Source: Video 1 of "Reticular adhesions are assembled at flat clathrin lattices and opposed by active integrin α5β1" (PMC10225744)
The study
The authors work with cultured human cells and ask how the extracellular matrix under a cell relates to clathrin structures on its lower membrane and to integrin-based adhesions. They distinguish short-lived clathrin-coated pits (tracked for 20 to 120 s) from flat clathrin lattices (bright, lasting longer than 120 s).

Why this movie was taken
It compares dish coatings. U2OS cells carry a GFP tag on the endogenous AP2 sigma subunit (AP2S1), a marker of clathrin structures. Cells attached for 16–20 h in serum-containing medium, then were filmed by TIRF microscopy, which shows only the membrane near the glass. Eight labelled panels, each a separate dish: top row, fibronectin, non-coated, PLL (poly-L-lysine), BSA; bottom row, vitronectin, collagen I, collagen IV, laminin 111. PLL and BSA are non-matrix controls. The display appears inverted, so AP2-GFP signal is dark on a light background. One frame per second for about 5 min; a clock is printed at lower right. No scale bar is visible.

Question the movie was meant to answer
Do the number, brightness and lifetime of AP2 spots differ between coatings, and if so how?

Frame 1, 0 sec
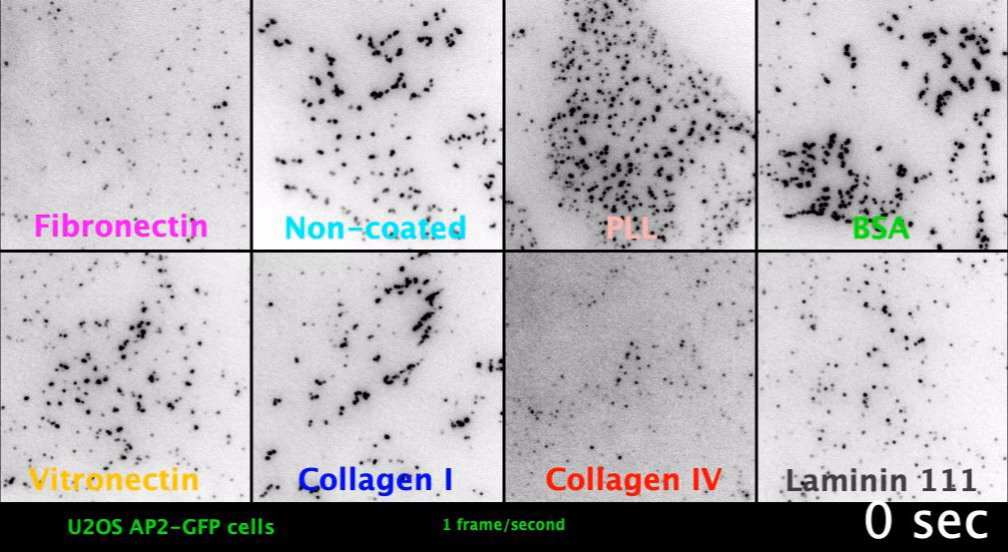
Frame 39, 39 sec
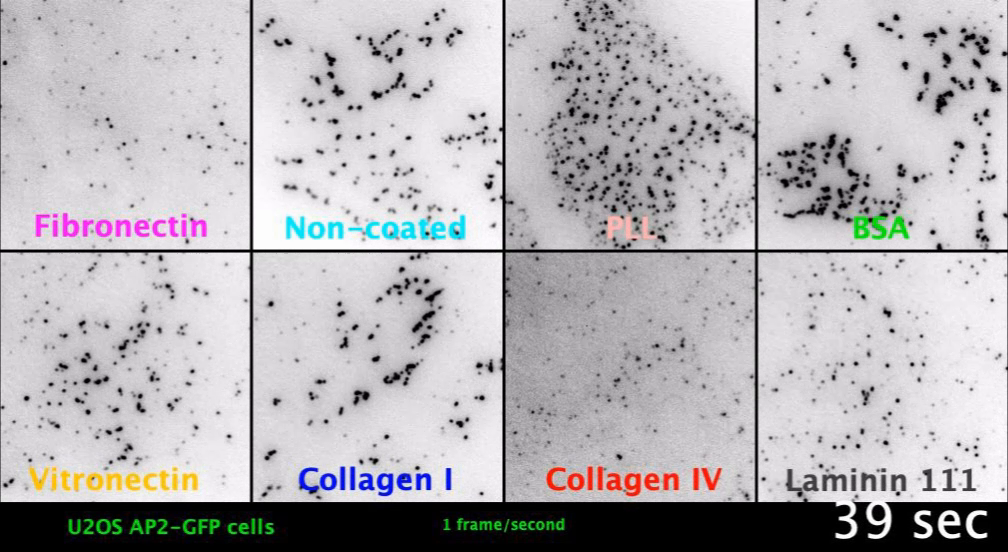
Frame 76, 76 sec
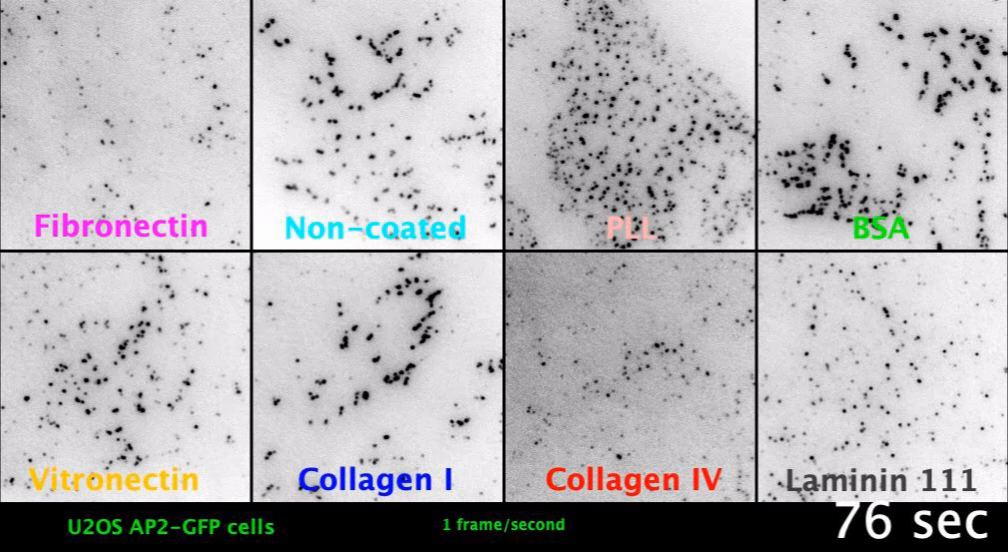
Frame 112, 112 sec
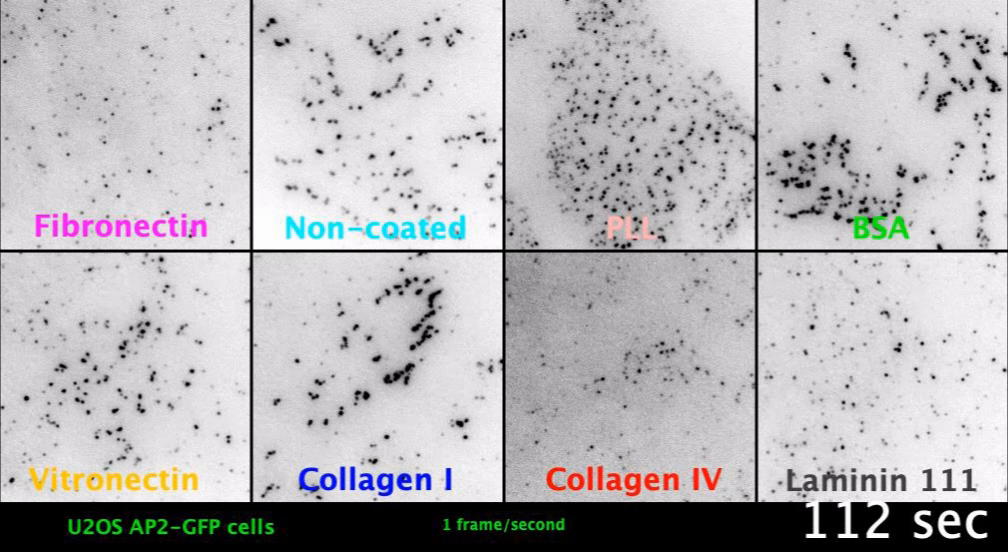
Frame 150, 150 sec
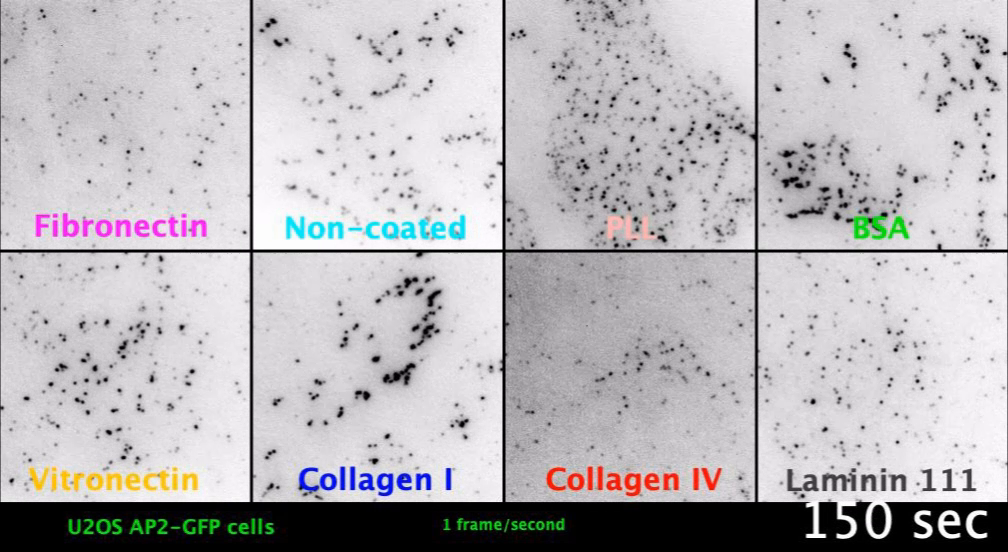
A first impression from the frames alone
A nearly always occupied AP2 site in the dish with the least persistence. Seen: a spot at what looks like the same place is present in most sampled close-ups from 0 s to 291 s. It is strong through about 51–112 s, weak around 119–136 s, then strong again near 187, 264 and 281–291 s, while most neighbours come and go. The notes put this cell at about 8% site persistence, so this site stands out. Established: single membrane sites can support consecutive pits. Inference: the rise and fall fits repeated pit formation at one anchored site, or a small lattice that sheds and reloads AP2. If common, fixed-site lifetimes would merge 'repeated pit' and 'lattice'. Chance reoccupation by unrelated pits is the main alternative.

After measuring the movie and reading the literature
A clathrin hot spot that never empties
On laminin, one tiny patch of membrane carried the endocytosis protein AP2 in all 298 movie frames while its parts brightened and dimmed out of step, which fits neighbouring pits turning over around or beside a small patch that does not leave.

The decisive test of mechanism, a scission marker at each dip, was not filmed, so whether vesicles leave this site is unknown. What can be seen is as follows.

On laminin 111 most AP2 spots are brief; complete tracks of at least 20 s have a median of 38 s. One site is present in 298 of 298 frames, with troughs near frames 60, 94, 132, 196 and 250. Focus and repeated frames do not explain it, drift was corrected, and short tracks scattered at random never exceed 0.68 occupancy. The observation stands. The site is not unique: six in the panel are occupied at least 95% of the time, and this is the steadiest.

It is not one point. It opens into arcs and doublets, its signal moves 1.6–1.8 px across two troughs, and one part dims while another brightens. The rises are the size of ordinary pits. In six of six laminin sites, the rise and fall of a hump agree better than a fall and the next rise. Simulated turning-over sub-sites reproduce this; simulated breathing lattices and permanently fluctuating sub-spots do not.

Some measurements cut the other way. At this site alone there are only three comparisons of each kind, one trough shows no movement, and two humps are less coherent than isolated pits. Simulated pits on three sub-sites empty out, whereas this site keeps about a third of its maximum, roughly one pit's worth. Persistent sites on the other coatings show a similar contrast. I therefore favour pit-sized turnover beside a small component that does not empty. The first reader's two options, repeated pits or a small lattice, probably both apply; a single anchored point does not fit.

This is known biology. Saffarian 2009, the reference behind the paper's 120 s cutoff, describes hot spots and separates them from plaques; Leyton-Puig 2017 describes pits forming at plaques. The source paper reports about 38% long-lived structures on laminin (Fig. 1 B), shows a laminin kymograph (Fig. S1 A) and classifies by lifetime alone, with no hot-spot analysis found.

A modest residue remains. In this laminin field, 25 of 32 tracks over 120 s dip below half between humps, about five of them expected by chance. At matched brightness the figures are 21/22 on laminin and 25/55 on uncoated glass, but also 36/45 on vitronectin, which does not suppress lattices. With one field per coating, no matrix rule can be claimed. Lifetime alone, however, does not distinguish recurrent pits from lattices in this field.

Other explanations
1. Small flat lattice whose pieces or edge pits come and go, with no independent pits: about 20%. For: floor, brightness. Against: out-of-phase parts and pit-sized rises. The boundary with the hybrid is a matter of resolution. A lattice that breathes as a whole, or has permanent sub-spots that merely fluctuate, predicts a ratio near 1 and is disfavoured by the pooled data.
2. Consecutive pits at exactly one anchored point, the reader's wording: about 4%. The 94–132 pair fits; the moves at 132 and 196 exceed localisation error, which meets the reader's own refutation criterion.
3. Chance reoccupation: <1% for this site, but about 6–7 of the 32 laminin tracks >120 s.
4. Focus, drift, debris or frame artefact: <1%.

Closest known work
Nearest: PMC2731173 (Saffarian 2009; passages opened), which the source paper cites for its 120 s rule. Same: pits form sequentially at one location, a new one appearing before the last is gone, sub-positions unresolved (<500 nm); auxilin bursts mark each loss; plaques are brighter and fluctuate faster than a pit lifetime. Different: other cells, clathrin/auxilin markers, no coating comparison.
PMC5511353 (Leyton-Puig 2017; passages opened): plaques fluctuate, split and are sites of pit formation, which covers the hybrid reading.
PMC4215538 (FCHO-edited HeLa; passages opened): defines hot spots as repeated budding from non-terminal puncta, citing Nunez 2011 and Gaidarov 1999. Nunez 2011 (PMC3298691) could not be opened.
Left as new: only the per-coating count of pulsing long tracks in this movie.

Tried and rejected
Randomising all tracks: circular, long tracks carry the occupancy. Choosing 1–3 Gaussians by BIC: always 3, overfitted, so no sub-site number is claimed. Width: only 32% of site frames exceed the 95th percentile of controls, so width is weak evidence. My first statement that the floor is 'two isolated spots' mixed aperture and Gaussian measures; in like-for-like aperture units the 1,715 floor is at the 65th percentile of complete pit peaks, about one pit. Unmatched comparison between coatings dropped for the brightness-matched one. Searches for long tracks misclassified at hot spots, or hot spots and matrix, gave no direct match.

